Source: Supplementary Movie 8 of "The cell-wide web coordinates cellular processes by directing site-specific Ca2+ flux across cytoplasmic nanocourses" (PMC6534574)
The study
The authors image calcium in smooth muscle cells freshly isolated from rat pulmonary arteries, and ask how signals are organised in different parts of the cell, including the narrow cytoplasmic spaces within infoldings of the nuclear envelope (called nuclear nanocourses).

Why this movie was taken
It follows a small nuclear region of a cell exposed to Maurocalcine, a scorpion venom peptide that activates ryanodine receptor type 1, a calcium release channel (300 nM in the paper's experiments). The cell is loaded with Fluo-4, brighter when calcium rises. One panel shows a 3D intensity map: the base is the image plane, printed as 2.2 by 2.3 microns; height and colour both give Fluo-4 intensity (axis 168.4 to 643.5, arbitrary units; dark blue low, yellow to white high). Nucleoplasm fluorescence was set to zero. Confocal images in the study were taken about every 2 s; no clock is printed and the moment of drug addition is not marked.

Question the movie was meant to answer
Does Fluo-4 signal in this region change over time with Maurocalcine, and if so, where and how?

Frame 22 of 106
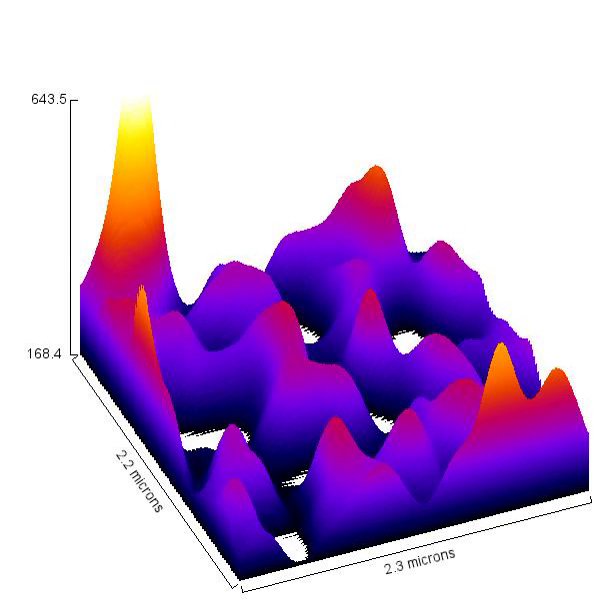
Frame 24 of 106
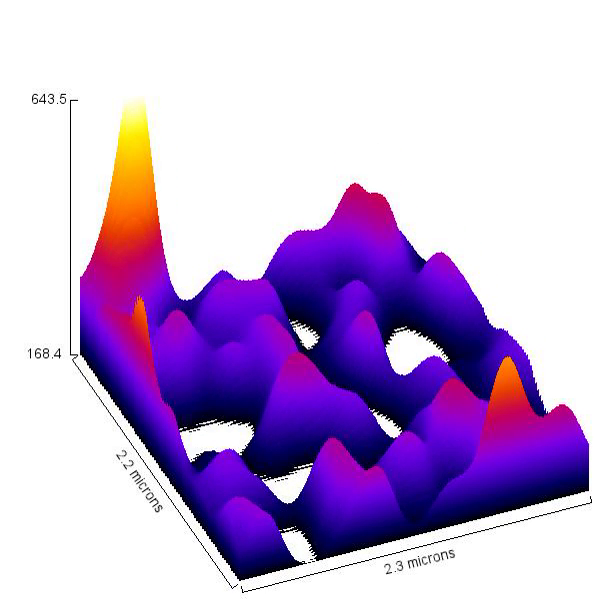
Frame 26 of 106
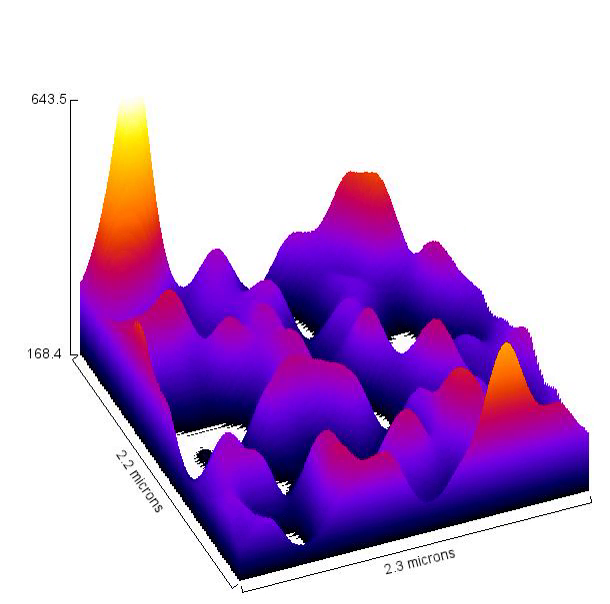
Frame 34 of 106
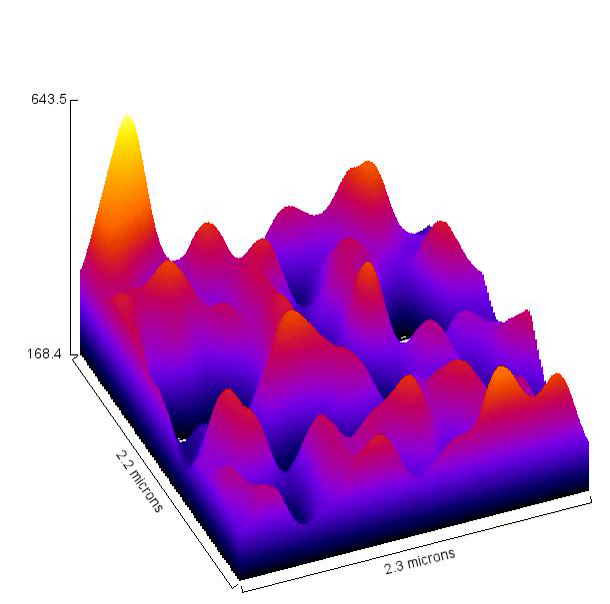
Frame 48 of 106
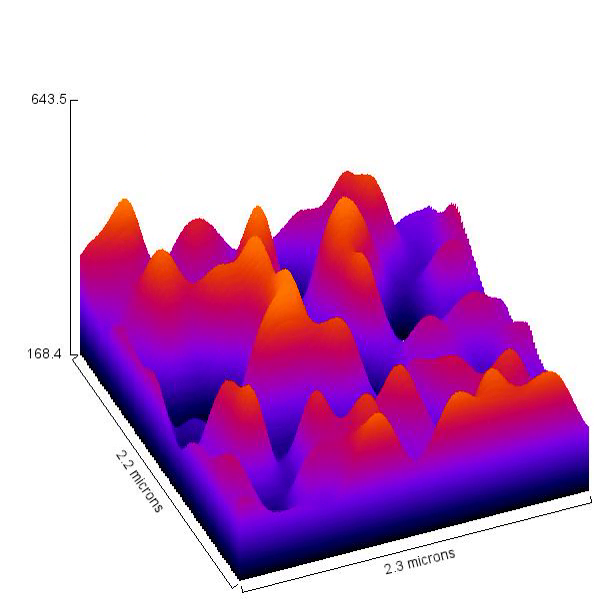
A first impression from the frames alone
The dominant edge site collapses as the interior rises, and its tip seems to shift toward the boundary. Seen: the site is above or at the scale limit until about frame 28, then falls to about the level of the interior peaks by 43-46 while those peaks climb. Its tip also appears to creep toward the side edge between about frames 25 and 52, by roughly a tenth of a micron or slightly more (a rough reading of the rendered axes), while nearby gaps keep their places. I earlier said the map did not slide; for this site that was too strong. Inference: the site may be leaving the cropped region or focal plane as the envelope deforms locally. Alternatively, an initially active cleft may lose its releasable calcium, with a weaker neighbour becoming the visible maximum. A uniform calcium rise explains neither.

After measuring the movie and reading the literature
A fading edge spot probably slid out of view
In one movie, the brightest calcium spot sits on the edge of a small cropped view and fades while much of the view's content creeps about a tenth of a micron toward that edge, so its fading cannot be read as the spot running out of calcium.

The deciding test, looking for the spot just outside the crop or in a neighbouring plane, could not be run: no uncropped version was found. What follows concerns 1 site in 1 movie.

The spot's fall is real. Un-projecting the rendered surface places it on the back boundary, 0.3 um from the left corner, with intensity rising right up to that boundary. It was truncated from the start. It stays at the display ceiling until about frame 33, reaches about 450 by frames 41-46 and about 400 by frames 53-58, while the interior rises.

The lateral creep is small where measurable (0.30 to 0.28 um, frames 34-48); later a low shoulder becomes the maximum. The statement that nearby gaps stay put holds for 1 of 2: the left gap moves 0.15 um toward the back edge, the right gap 0.02 um. Registration finds 4 of 4 quadrants moving toward the back edge by 0.05-0.18 um between frames 27 and 51, robust to a 4% error in height scale. The spot's quadrant moves 0.05-0.08 um backward and 0.04-0.06 um sideways. Against this, 3 of 7 individual features, including the peak nearest the site, did not move back.

A blurred spot at a boundary loses much visible height with such a shift. The flank steepens as it falls, and a constant sliding spot fits better than a stationary fading one (rms 8.3 v 13.2). But the fit needs about twice the measured motion and its points are not independent. The motion I measured would give perhaps a third to four fifths of the fall. Some fading began before the slide: the plateau was narrowing and two other edge spots dimmed. In the whole-cell Maurocalcine movie, 8 of 8 initially brightest peaks dimmed in view while the mean rose, which selecting extremes also produces. In resting Movie 1 the cell mean itself fell. Depletion and focus change are therefore neither shown nor excluded as contributors.

The paper plots what appears to be the same event in Supplementary Fig. 6c-d, where a white corner spot present before the drug is gone after it; the legend names only the rising sites. The paper reports relaxation and says cells with disruptive movement were excluded. Why the content moves, relaxation or stage drift, is untested. Fixed windows sampling moving muscle are a known problem (PMC4280886).

Verdict: mainly displacement over a crop edge, about 0.6. This is a caution about reading this movie's edges, not new biology.

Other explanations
1) Local loss of releasable calcium. For: 8 of 8 bright peaks in Movie 7 dim in view while the cell mean rises 82 to 92; two edge spots fade early here. Against: stationary fading fits worse; no store measurement. Main cause about 0.12; contribution not excluded.
2) Focal-plane change or out-of-plane deformation. For: several edge spots fade together; Z resolution about 0.58 um; registration correlation drops. Against: does not by itself give in-plane motion; authors say they excluded cells with focus-altering movement. Main cause about 0.2.
3) Bleaching. Against: interior rises from about 257 to 484. In resting Movie 1 the cell mean falls 112 to 77, so slow signal loss of unknown cause occurs in this preparation. Main cause about 0.03.
4) Selecting the initially brightest site (regression to the mean). Can explain part of Movie 7 and of this fall; not the quadrant motion. Main cause about 0.05.
5) Rendering or clipping. Explains the ill-defined tip before about frame 33, not the later fall; 4% height error does not remove the slide.

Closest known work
Nearest: PMC6534574 (opened; source). Same: Supplementary Fig. 6c-d plots an edge spot lost after Maurocalcine, apparently this one, and the paper reports relaxation. Different: the loss and the motion are not described in what I read. Left as new: only a measurement caution about this 1 movie.
PMC7587525 (opened): same laboratory's review; repeats the Maurocalcine rise and relaxation; no collapsing site in the passages read.
PMC4280886 (opened): motion-corrected calcium imaging of contracting uterine muscle; same kind of artefact (a fixed window sampling changing tissue), at micron scale and larger, other tissue, no Maurocalcine.

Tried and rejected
Tip tracking before about frame 33 (clipped). First tip-depth estimate, biased by mixed skyline pixels; replaced in a check. Local centroids of some features, contaminated by occlusion-edge pixels but reported because some disagree with the slide. Template match to Movie 7: scores about 0.6 at inconsistent sizes and orientations. Front-left registration chains with steps 5, 8 and 14 jump by about -0.25 um and were not used. Exact split between sliding and fading: not possible from a truncated peak.

